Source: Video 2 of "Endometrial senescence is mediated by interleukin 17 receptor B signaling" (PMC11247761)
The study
The authors examine what the receptor IL17RB and its ligand IL17B do in human endometrial epithelium, using a cell line and three-dimensional cultures grown from endometrial tissue donated by hysterectomy patients.

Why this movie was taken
Dissociated endometrial cells were sorted by flow cytometry as epithelial (CD9+/CD10−) and split by IL17RB. This movie shows only IL17RB(+) cells, seeded in Matrigel (4.5 × 10³ cells per 5 µl) in expansion medium and tested for organoid formation. Four labelled panels: top left, untreated control; top right, SP600125 (JNK inhibitor, 5 µM); bottom left, IL17B (100 ng/ml); bottom right, IL17B + SP600125. Images are greyscale and look like transmitted light; no fluorescent reporter is described for the movie. The donor is probably EM_9 (age 33, proliferative stage), the one listed for time-lapse. The printed clock runs from 0h00m to 168h00m (7 days) over 85 frames, so about 2 h per frame. Scale bars 100 µm.

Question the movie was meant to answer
How do single IL17RB(+) cells behave over a week in Matrigel, and do IL17B, the JNK inhibitor, or both together change the number or growth of organoids?

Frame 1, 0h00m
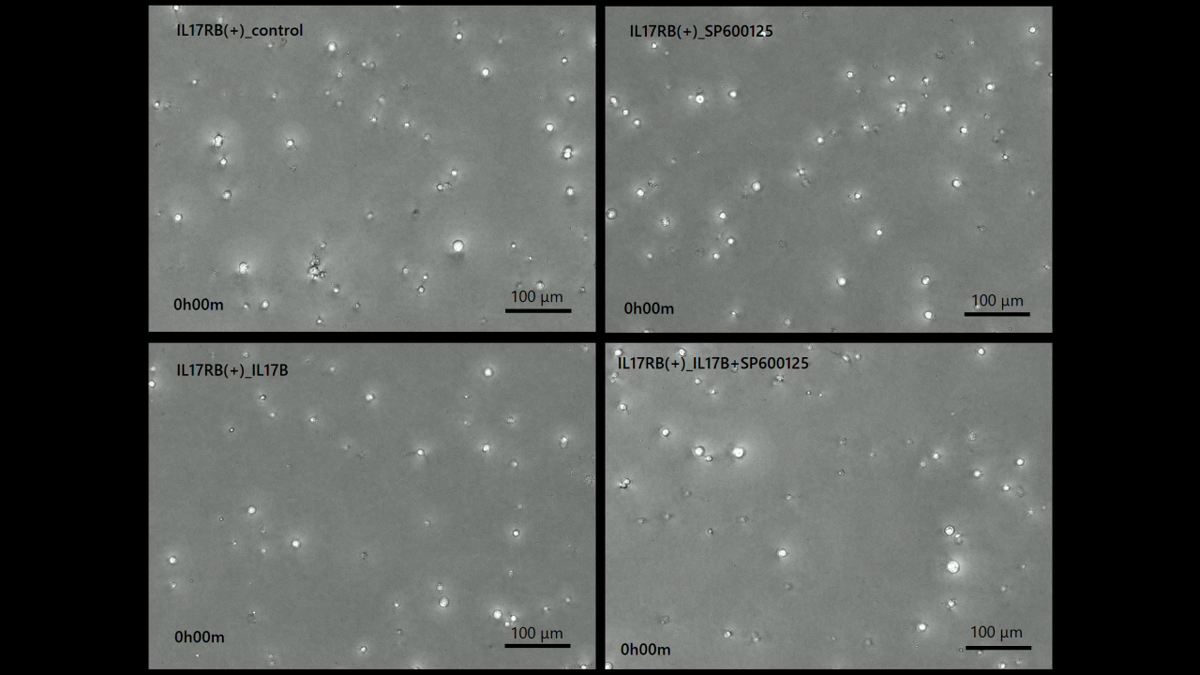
These cells are human endometrial epithelial cells, sorted for surface IL17RB and embedded in Matrigel, which stands in for the basement membrane they lost on dissociation. The endometrial epithelium rebuilds itself every menstrual cycle. In other endometrial cultures, a minority of isolated cells can survive, divide, polarise and enclose a lumen, forming a gland-like organoid. IL17RB binds IL17B and, more tightly, IL-25; its signalling is known mainly from IL-25, and can reach TRAF6, NF-κB and MAP kinases including JNK [PMC7186465]. JNK can promote either proliferation or stress-induced death, so the effect of SP600125 is hard to predict, and the drug also inhibits other kinases [PMC5817830]. The four conditions ask whether added IL17B changes organoid founding or growth, and whether any such effect needs JNK.

At time zero the cells are mostly isolated, rounded and roughly 10–15 µm across, as expected without established contacts; a few, including one in the control and one in the combined treatment, are already about 20 µm. No lumen or epithelial wall is visible. Small, dim or granular bodies are probably debris, dying cells or cells out of focus. The control also holds a ragged clump and a few touching pairs, so not every later organoid need be clonal. Bright round cells are fewest with IL17B (about 18) and the combined treatment (about 23), against about 27 in control and 33 with SP600125, so organoid counts must be judged against starting numbers.

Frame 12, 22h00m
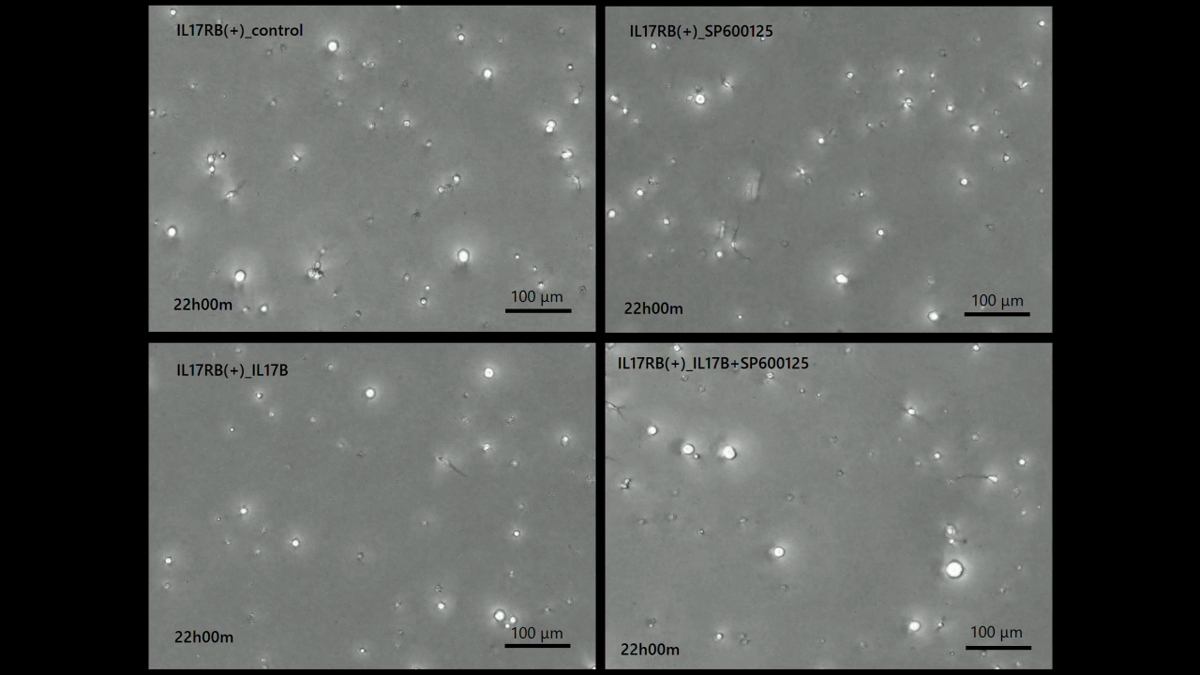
Over the first day the cells are re-establishing contact with the matrix, and their behaviour is diverging: most stay round and nearly in place, a few enlarge, and a minority spread or become elongated and motile. In the IL17B field one cell extends long, thin processes on both sides by 4 h, then shifts a few cell diameters, trailing a process at 22 h. With SP600125, one round cell flattens within 8 h into a pale sheet, about 40 µm long by 22 h. Elongated cells appear in all four fields, so spreading neither requires added IL17B nor is abolished by the inhibitor. Integrin-driven actin protrusion into Matrigel is the probable mechanism; these could be migrating epithelial cells or a few stromal cells that escaped sorting.

The first divisions probably begin now: a round SP600125 cell becomes a touching doublet by 14 h, and a control cell does so by 22 h. The largest body in the combined treatment widens from about 20 to nearly 30 µm. A small body beside it swells into a clear-walled vesicle about 23 µm across by 16 h, then shrinks to a granular body at 20–22 h, so swelling alone is not growth. A control cluster has loosened into separate bodies. No lumen is established, and no treatment difference is convincing yet.

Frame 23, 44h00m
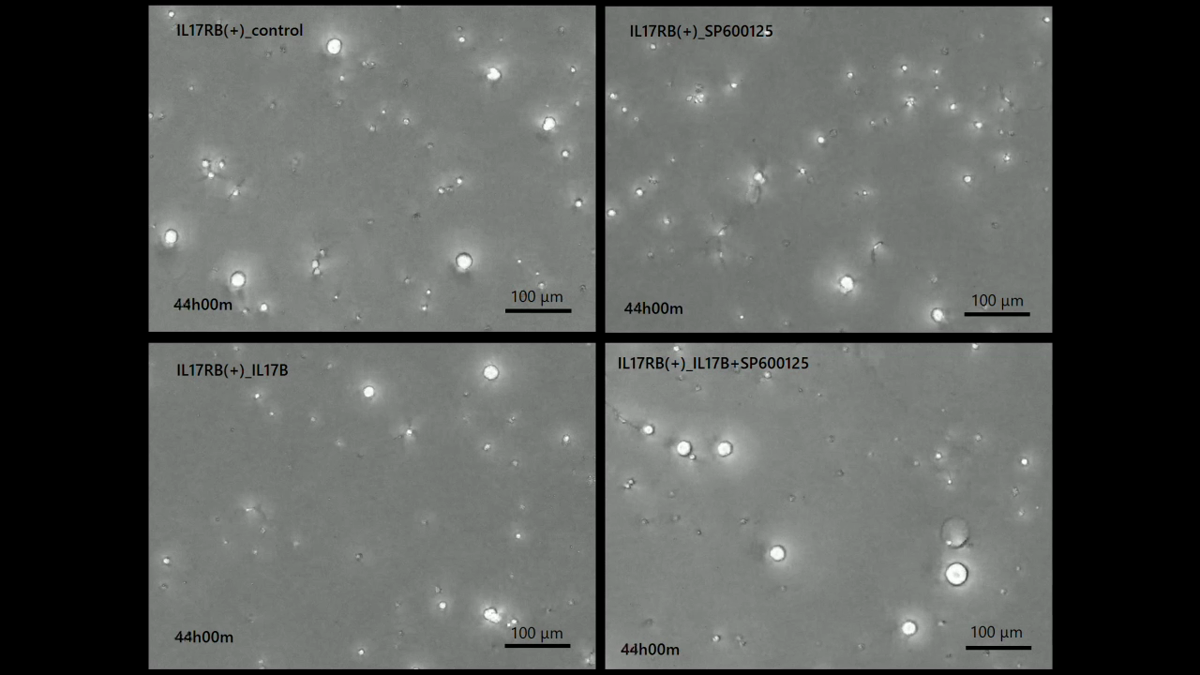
A minority of cells are now establishing themselves as organoid founders while others drop out. Compact bodies widen gradually in all four conditions, which favours growth over focus drift. In the control, a touching pair merges into one irregular body. With IL17B, a round founder starts to bud at 36 h and is a lobed cluster by 40–44 h. With SP600125 alone, the founder that was a doublet on day one breaks into lobes at 30–34 h and is only partly drawn together at 44 h, probably repeated division with incomplete cadherin-based compaction. If so, JNK inhibition at this dose does not block early proliferation. The flattened SP600125 body lengthens to about 65 µm by 38 h, and a bright lobed piece rises from it at 42–44 h, so the spread form is not fixed.

In the combined treatment, the small body that had collapsed at 20–22 h inflates again, to a pale, thin-walled vesicle roughly 40 µm across at 44 h. Ion-driven fluid secretion into an early cavity could explain this, but so could osmotic ballooning of a single cell, and no cell layer is resolved.

With SP600125, a bright round cell breaks into granular fragments between 40 and 44 h, probably dying. With IL17B, one round cell spreads and puts out a process, while another fades to a dim remnant, through death or movement out of focus. Founders are too few to rank the treatments.

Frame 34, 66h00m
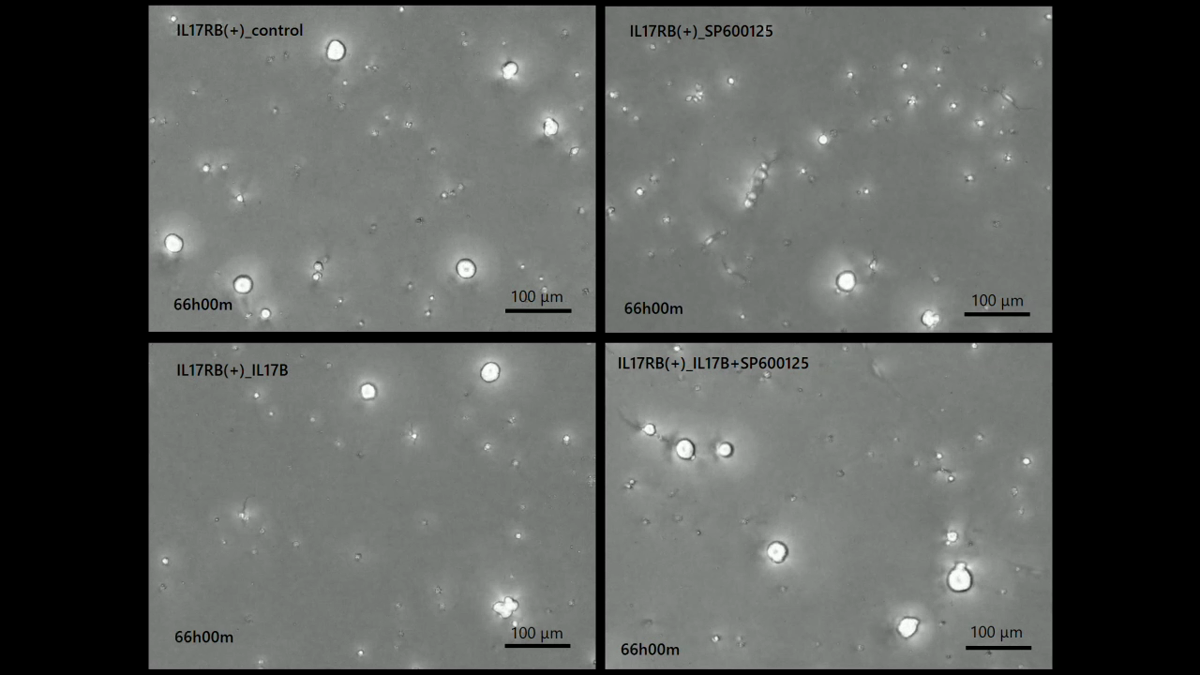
The surviving founders keep building compact multicellular bodies, probably through slow division with cadherin-based adhesion smoothing their outlines. In the control, several widen to roughly 28–32 µm; IL17B and combined-treatment founders also enlarge, so the inhibitor does not abolish growth even with IL17B present. Their interiors remain too refractile to establish a lumen.

Other bodies compact less well. The IL17B cluster rounds up at 48 h but is distinctly lobed again by 60–66 h, suggesting division outpacing compaction or loosening adhesion, while a round neighbour fades around 56 h. With SP600125 alone, the body that flattened on day one rounds up along its length: its bright piece passes to the other end at 52 h, and by 56 h it is a chain of rounded units roughly 65 µm long with thin processes, probably several cells spreading along the matrix. One founder there becomes lobed at 64–66 h.

The combined-treatment vesicle peaks near 48 µm at 46 h, then within 2 h is a small body that stays bright and compact to 66 h. This is its second collapse. A body that inflates, collapses and survives twice fits leakage or rupture of a fluid-filled cell or small cyst better than a dying cell, but a true lumen is not shown. No treatment ranking is justified yet.

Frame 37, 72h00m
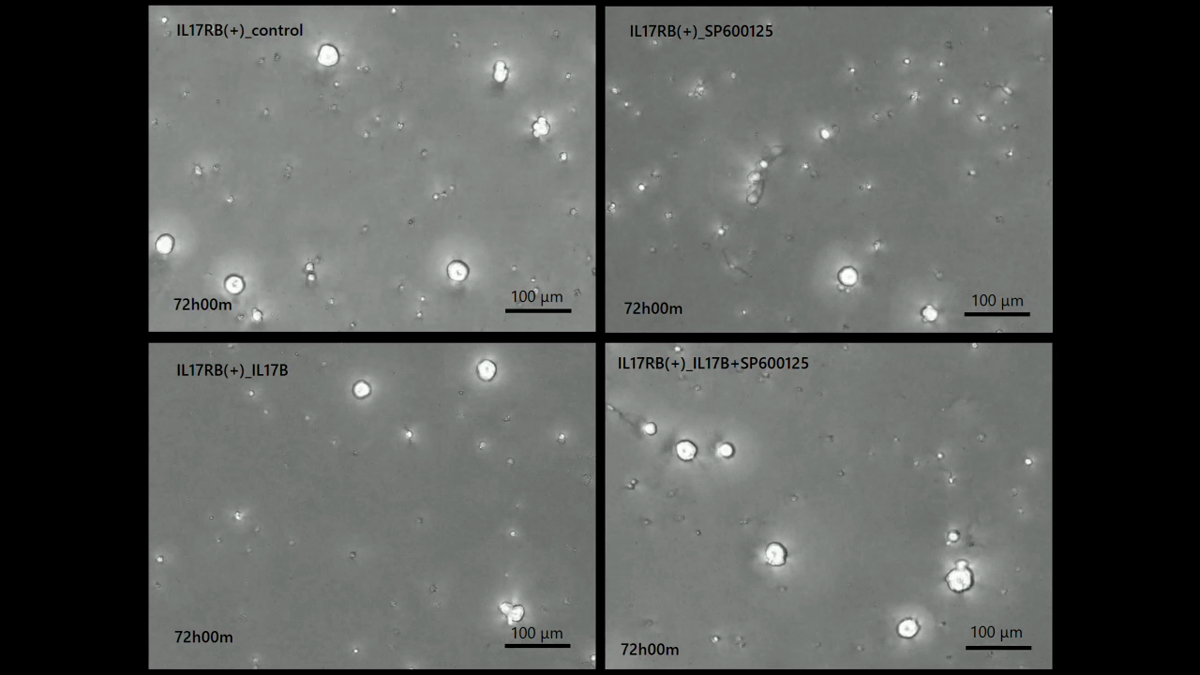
The founders are switching between compact and lobed states, probably because dividing cells round up and bulge before cadherin contacts and cortical tension draw them together again. In the control, one body becomes an elongated doublet and its neighbour changes from nearly smooth to grape-like between 68 and 70 h, much faster than the gradual widening. Blebbing or the early fragmentation of dying cells could look similar, so whether the lobed control bodies recompact will be informative.

The reverse occurs elsewhere: the founder lobed at 66 h with SP600125 alone becomes rounder, an irregular one in the combined treatment rounds by 70 h, and the IL17B cluster draws into fewer, broader lobes. That weakens my suggestion of lasting adhesion loss in that cluster, and lobing is clearly not specific to IL17B. Recompaction apparently survives JNK inhibition.

The SP600125 chain rearranges into broader, paler units with a thin extension, consistent with motile, spreading cells. The largest founders barely grow, and no lumen is resolved.

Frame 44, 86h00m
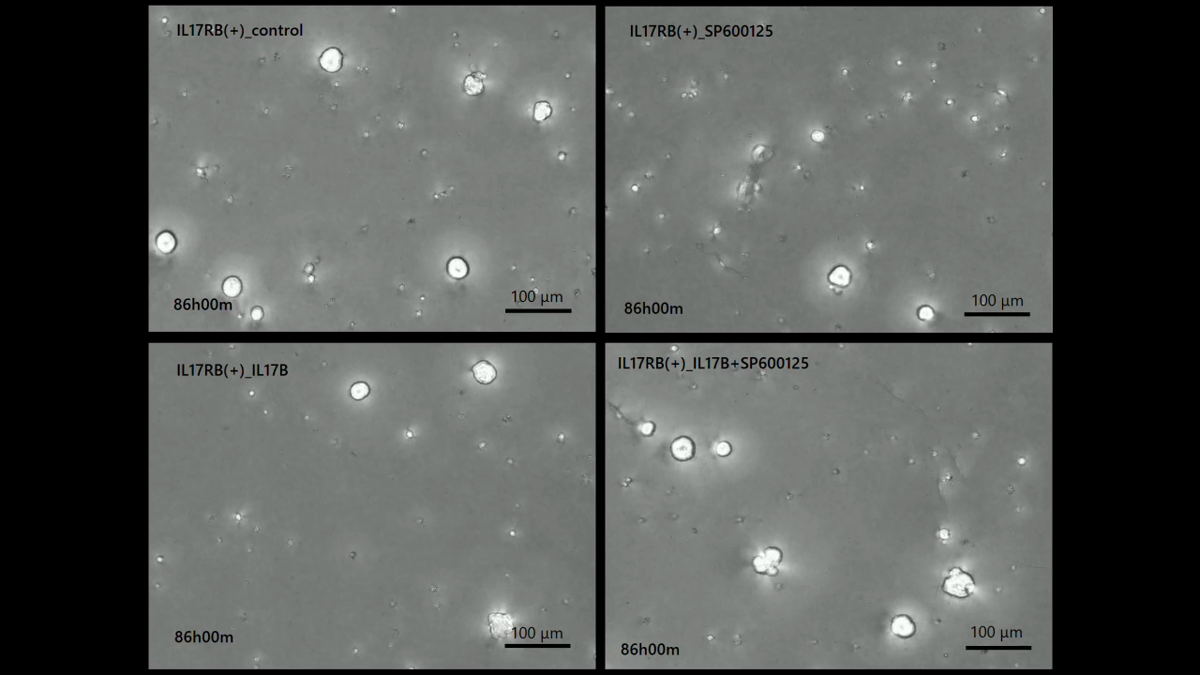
The lobed control founder gives a useful answer: its grape-like lobes draw together by 76-80 h and it stays compact to 86 h, about 25 µm from where it was. Reversible loosening with renewed cadherin adhesion therefore fits better than fragmentation of dying cells. The neighbouring doublet alternates between lobed and compact, becomes a broader, grainy body and shifts about 45 µm while nearby founders hold position, so it is probably pulling on the Matrigel as a group; small particles beside it may be shed cells.

With IL17B, the larger round founder widens from about 31 to 38 µm and its surface becomes bumpy from about 82 h, probably as individual cells become distinguishable. The cluster also turns into a grainy, many-lobed body. In the combined treatment, one round founder becomes trefoil and the largest grows irregular, while slender cells extend above it. With SP600125 alone, the chain spreads and separates, but one founder rounds up. Growth and shape cycling thus persist under inhibitor. No lumen is resolved, and treatments remain unranked.

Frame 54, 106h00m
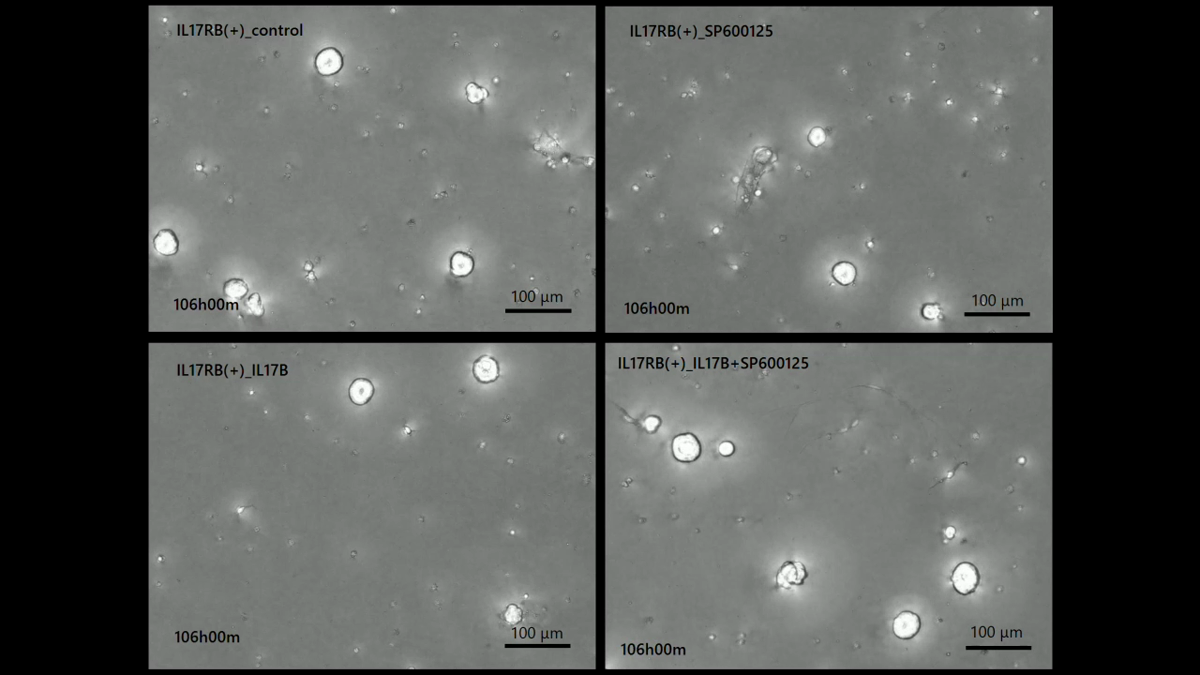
The founders are now following two broad paths: some stay cohesive and grow, while others lose cohesion and spread into the matrix. The control founder that recompacted earlier becomes lobed again by 90 h, elongates, then opens between 96 and 100 h; by 106 h it is a spiky, spread group reaching nearby cells. Its recompaction was therefore temporary. Weakened cadherin contacts and stronger integrin-based protrusion could explain this, although some cells may be dying. Its neighbour rounds up, then becomes trefoil, so shape cycling continues too. The paths are not fully separate: a smooth, round control founder also bulges at 96–100 h, then recloses by 102 h.

The SP600125 chain briefly gathers into a grape-like cluster, then flattens into a pale, elongated group, so spreading continues with the inhibitor present. The IL17B cluster splits in two at 98 h and is a small compact body beside faint material by 102–106 h, probably through cell loss or dispersal.

Smooth founders widen in all four conditions: one with IL17B from about 30 to 39 µm, and one in the combined treatment from about 37 to 45 µm. The largest early founder in the combined treatment smooths into an oval. Central marks do not establish lumens, and treatments remain unranked.

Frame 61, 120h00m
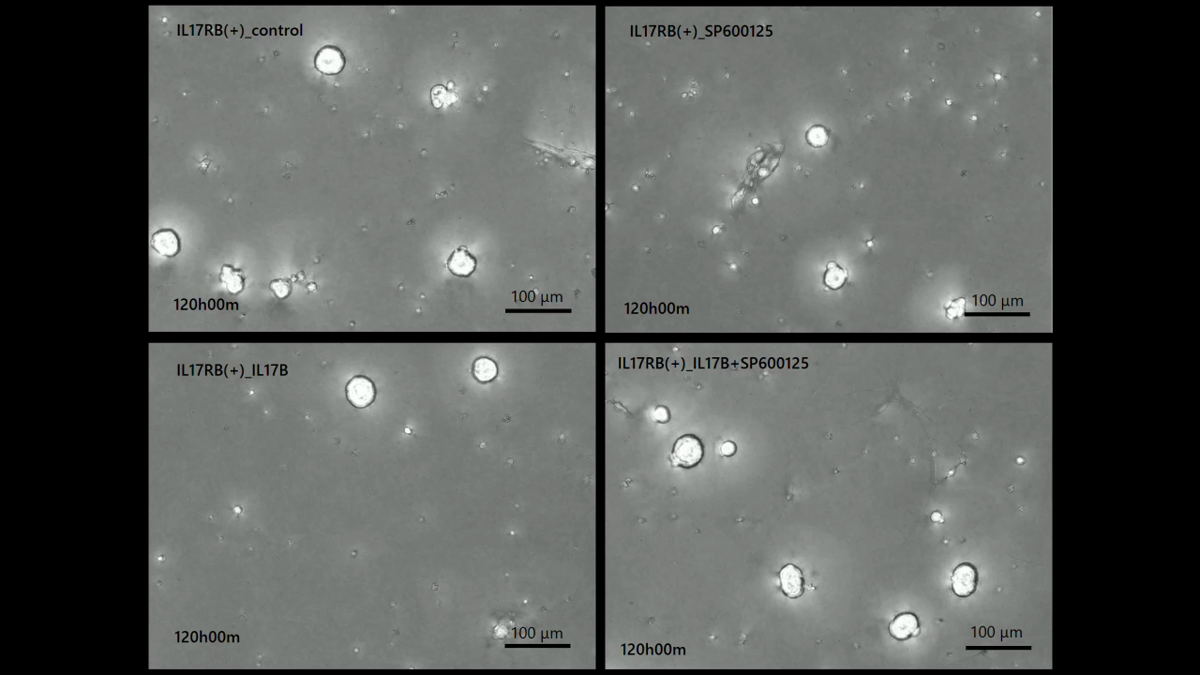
The larger founders keep growing as cohesive bodies, while smaller groups rearrange and migrate. In the control, one round founder widens from about 42 to 45 µm; with IL17B, one grows from about 39 to 47 µm while its equal-sized neighbour hardly changes. Division is the likely cause. The central mark in the growing IL17B founder gives way to a grainy texture, so a persistent lumen is still not shown.

The control founder that bulged earlier does so again at 108–110 h and draws its main lobes in by 112 h, though its surface stays bumpy; the ragged combined-treatment founder becomes a compact oval by 112–114 h. Cohesive founders thus loosen repeatedly but briefly, and recompaction persists under inhibitor.

The control trefoil shifts about 50 µm while lobed, and one member of a pair moves away toward small bodies, probably by collective traction. The control spread group stretches into a thin sheet. With SP600125, one founder turns bilobed at 116 h and buds, and another breaks into lobes and moves. The IL17B cluster flattens into pale, spread material at 110–112 h, then gathers from 114 h into a lobed, compact body by 118–120 h. That reversal shows surviving cells that spread and regroup, so its fading was not simply death. Treatments remain unranked.

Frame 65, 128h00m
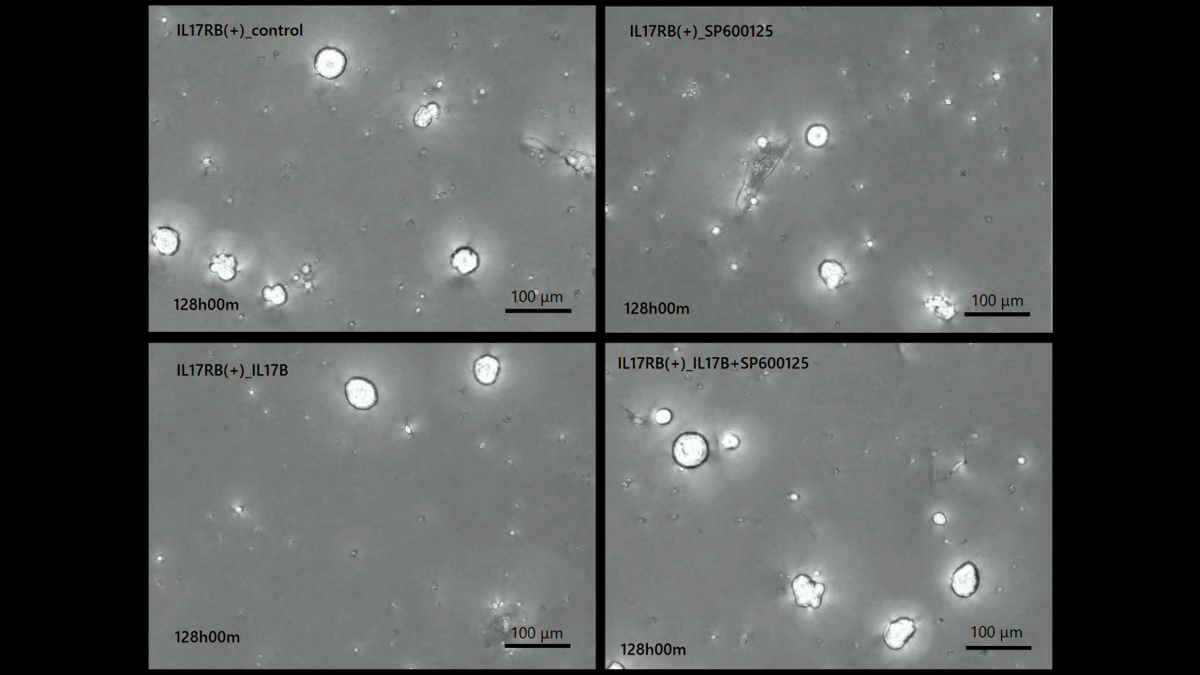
The largest rounded founder in the combined treatment is growing quickly for this movie, from about 49 to 54 µm. Its side bulge shrinks until the outline is nearly smooth by 128 h, perhaps as those cells are drawn in. Its inner ring is most distinct at 124–126 h, making it the best lumen candidate so far. Division plus early fluid secretion could explain this, but a solid refractile sphere could produce the same ring.

Two other combined founders lose their ovals: one becomes bilobed at 122 h and clover-shaped by 128 h, while shifting about 30 µm. Large size therefore does not secure a compact shape. Slender cells there extend processes over 200 µm long by 126 h. Where one of them had its cell body, a bright round body appears at 128 h, perhaps the cell retracting or rounding for mitosis.

With SP600125 alone, the grape-like group flattens again, and another founder fragments into lobes. A control doublet migrates about 40 µm and tightens. With IL17B, the two smooth founders gain only a few micrometres, while the regrouped cluster breaks up at 126–128 h into small round bodies and dark granular material, probably dispersal with some death. Treatments remain unranked.

